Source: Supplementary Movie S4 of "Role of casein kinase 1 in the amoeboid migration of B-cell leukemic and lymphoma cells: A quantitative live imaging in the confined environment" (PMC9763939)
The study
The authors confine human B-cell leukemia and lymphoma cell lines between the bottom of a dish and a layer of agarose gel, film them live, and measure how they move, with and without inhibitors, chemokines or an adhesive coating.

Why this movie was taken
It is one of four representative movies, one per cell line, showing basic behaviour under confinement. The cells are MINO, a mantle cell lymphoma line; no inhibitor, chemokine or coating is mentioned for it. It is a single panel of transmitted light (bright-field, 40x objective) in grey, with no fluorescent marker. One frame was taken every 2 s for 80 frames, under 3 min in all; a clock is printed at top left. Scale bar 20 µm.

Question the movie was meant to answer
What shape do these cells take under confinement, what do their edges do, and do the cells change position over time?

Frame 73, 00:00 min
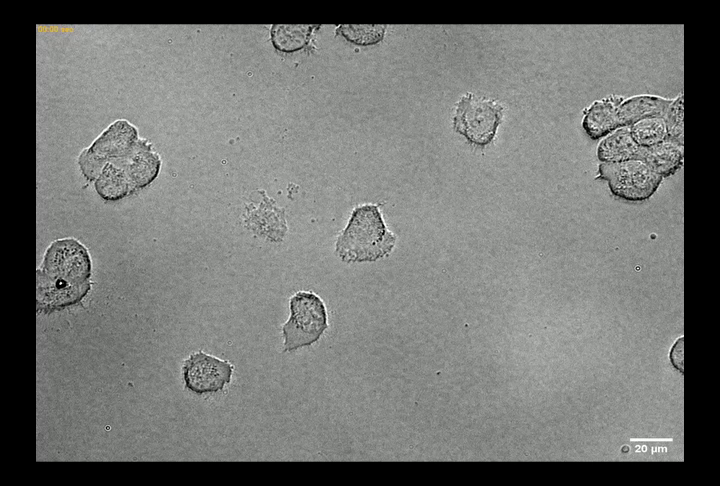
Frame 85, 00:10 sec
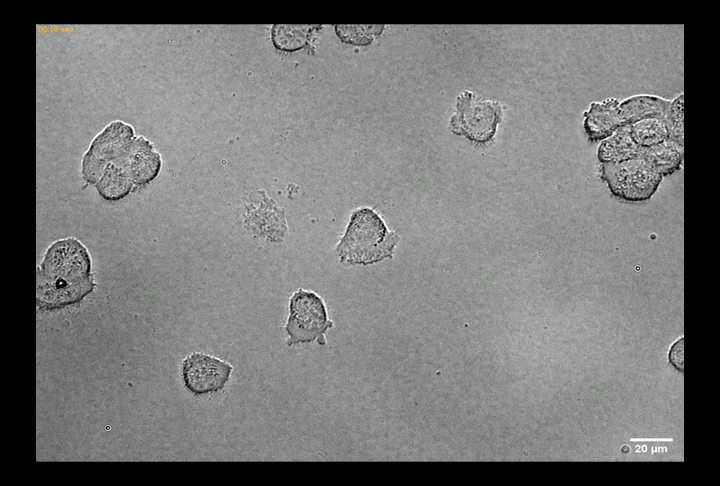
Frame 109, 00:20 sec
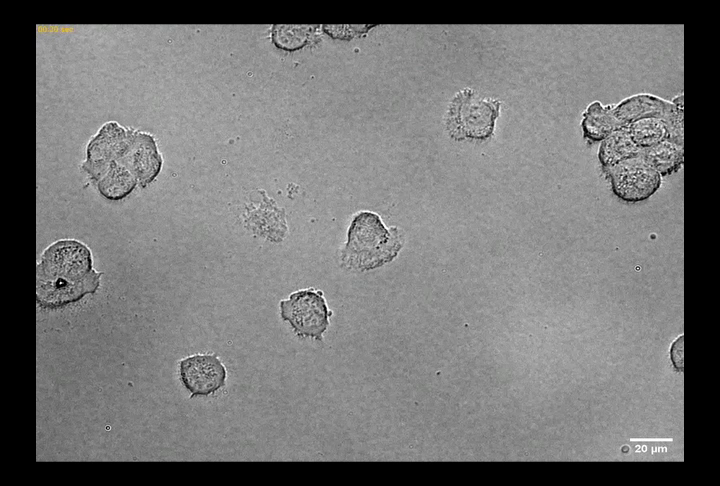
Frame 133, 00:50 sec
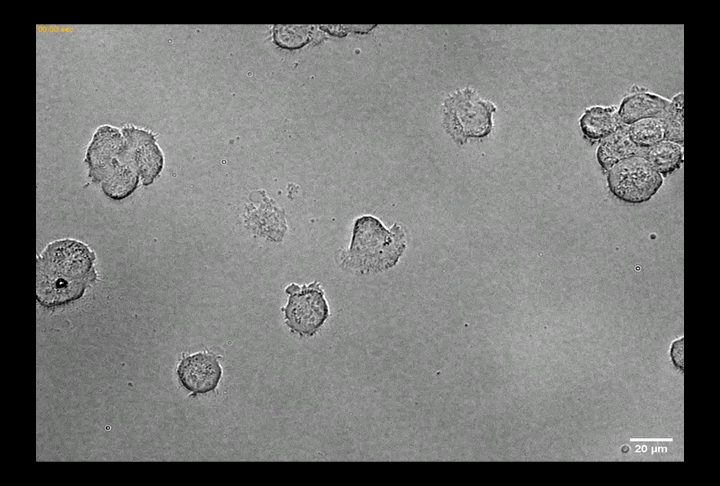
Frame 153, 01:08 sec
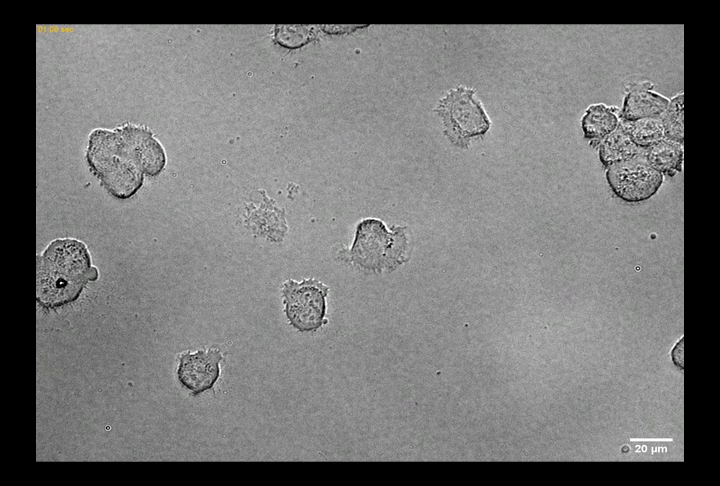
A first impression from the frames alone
The protrusive sector travels around the perimeter of every free cell, with no shared handedness. Seen: in the comma-shaped cell, protrusion passes from the bottom lamella (73) to the left flank (94-105) and top margin (116-143), then back through upper left to left (165-234). The fan-shaped front goes from bottom to lower right to right (73-190). The isolated cell's fringe goes from left to bottom (105-230). The lowest cell's goes from top to right (133-234). Each front shifts by about a quarter turn within roughly 1-1.5 min, often to an adjacent margin. Two cells turn one way, one the other way, and one reverses. Inference: a laterally travelling zone of actin activity, as in excitable-network models of other amoeboid cells, could explain this better than independent random protrusions. The earlier notes describe each turn alone and never compare the cells.

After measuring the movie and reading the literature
Protruding edge slides sideways in four lymphoma cells
In 4 of 4 free cells of one movie the protruding part of the edge slid sideways by about 75-200 degrees within one to two and a half minutes, three cells one way and one the other, but 0 of 7 cells in a second movie of the same cell line did so as clearly, and such sliding is already known in other crawling cells.

First, what limits the claim. No test here addresses mechanism, since the film has no actin or signalling marker. The second MINO movie did not repeat the result by the strict criterion (0 of 7 cells). That criterion was set after seeing the four cells.

MINO lymphoma cells under agarose stay nearly in place while their edges are very active. I segmented the four free cells and mapped edge velocity against angle over the 80 unique images. In 4 of 4 the map contains slanted protrusion bands: velocity 40 s later correlates best after a turn of +90, +50, +50 and -55 degrees. Threshold, velocity window and removal of thin projections do not change the signs. Simulated stationary patches reach the same mean slant in 0.3-5.7% of four-cell draws, but cell by cell only the comma cell exceeds the 95% level. The body turns 9-36 degrees, less than the front, so the front is not simply carried round.

The description needs correcting. In the comma cell, bottom, left and top activity in the first 40 s are separate events; only then does a front sweep counter-clockwise. Three cells go counter-clockwise and one clockwise. Travel is uneven: slant is weak within each half of the fan cell's record and changes sign in the lowest cell.

Elsewhere, 1 of 3 HG-3, 0 of 7 MEC-1 and 0 of 6 MAVER-1 cells meet the criterion. In Video6, slant sign differs between 150-s stretches in 7 of 7 MINO cells, which speaks against a long-lived rotating wave.

The most likely reading is ordinary front steering, in which protrusion recruits adjacent edge on one flank and withdraws from the other, with occasional de novo blebs. Chance adjacency and an excitable wave remain possible.

The passages and figures read in the source paper report dynamic protrusions and oscillation around one spot and plot nuclear tracks; they do not analyse the edge. The phenomenon is known: tilted protrusion streaks in Dictyostelium, protrusions travelling around cells, ordered adjacent plus de novo pseudopods and continuous steering in neutrophil-like cells. What is left as new is the cell type and setting, in four cells of one movie. Testing it needs many cells, a criterion fixed in advance, longer fast imaging and an actin or PI3K reporter.

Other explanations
1. Independent protrusions that by chance lie next to each other: about 17%. For: n = 4; single-cell D mostly within the static null; the comma cell's first 40 s; Video6 within the null. Against: all four cells also show a 40-s lateral shift with raised correlation, and mean |D| 0.55 is reached in only 0.3-5.7% of null draws.
2. Self-sustaining travelling (excitable) wave around the rim: about 13%. For: slanted bands, about 0.5-1.9 deg/s. Against: no repeated circuits, uneven speed, slant sign differing between stretches in 7 of 7 Video6 cells, no reporter.
3. Rigid rotation of the cell: about 2% as sole cause. For: body turns in the same sense as the front in 4 of 4. Against: 9-36 deg against 75-200 deg for the front.
4. Drift, focus or segmentation artefact: about 3%. For: the bright halo pushes the outline outward and touching debris is sometimes included. Against: debris stays fixed; results stable to threshold, window and mask opening.

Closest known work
Nearest opened: PMC3305346 (opened), Driscoll 2012, Dictyostelium: protrusion location shifts continuously along the boundary and gives tilted streaks in kymographs. Same readout and result; differs in organism, in migrating cells and in zig-zagging.
PMC3914813 (opened): reviews lateral waves around the circumference of many spreading cells, laterally travelling bulges, and a lamellipodium travelling around a circular Drosophila cell after PAK3 depletion. Same kind of phenomenon; other cells, no agarose confinement.
PMC2668753 (opened): new pseudopods form about 55 deg beside the old one, with occasional de novo ones elsewhere. Accounts for adjacency and for the comma cell's jumps; there, left/right alternation dominates.
PMC10553818 (opened), HL-60: fronts steer continuously either way under local PI3K stimulation at the lateral edge. Same geometry, but induced.
PMC7380942, PMC8479871 (abstracts only): propagating GTPase or PIP3 waves.
Left as new: only the cell type and setting, four near-stationary MINO cells under agarose in one movie. I found no paper on this in confined B-lymphoma cells, in a limited search.

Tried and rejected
Came out against or weak: half-movie slant; Video6 replication, 0 of 7 strict; single-cell comparison with the static null, only comma above 95%; MEC-1 0 of 7 and MAVER-1 0 of 6.
Tried and rejected as explanation: rigid body rotation; threshold, window and mask effects; sampling interval.
Not run: surrogates fitted to each cell's own protrusion width and lifetime; a criterion fixed in advance on fresh cells; a direct test linking front angle to nuclear movement. Cannot be run on these data: actin, Rac or PI3K reporter, Arp2/3 inhibition.
A check gave no output and was rerun in checks. Cells in Videos 1-3 that merged, touched the border or changed area more than 1.8-fold were excluded. Video6 outlines may be disturbed by the nuclear stain and drawn tracks (green channel used).

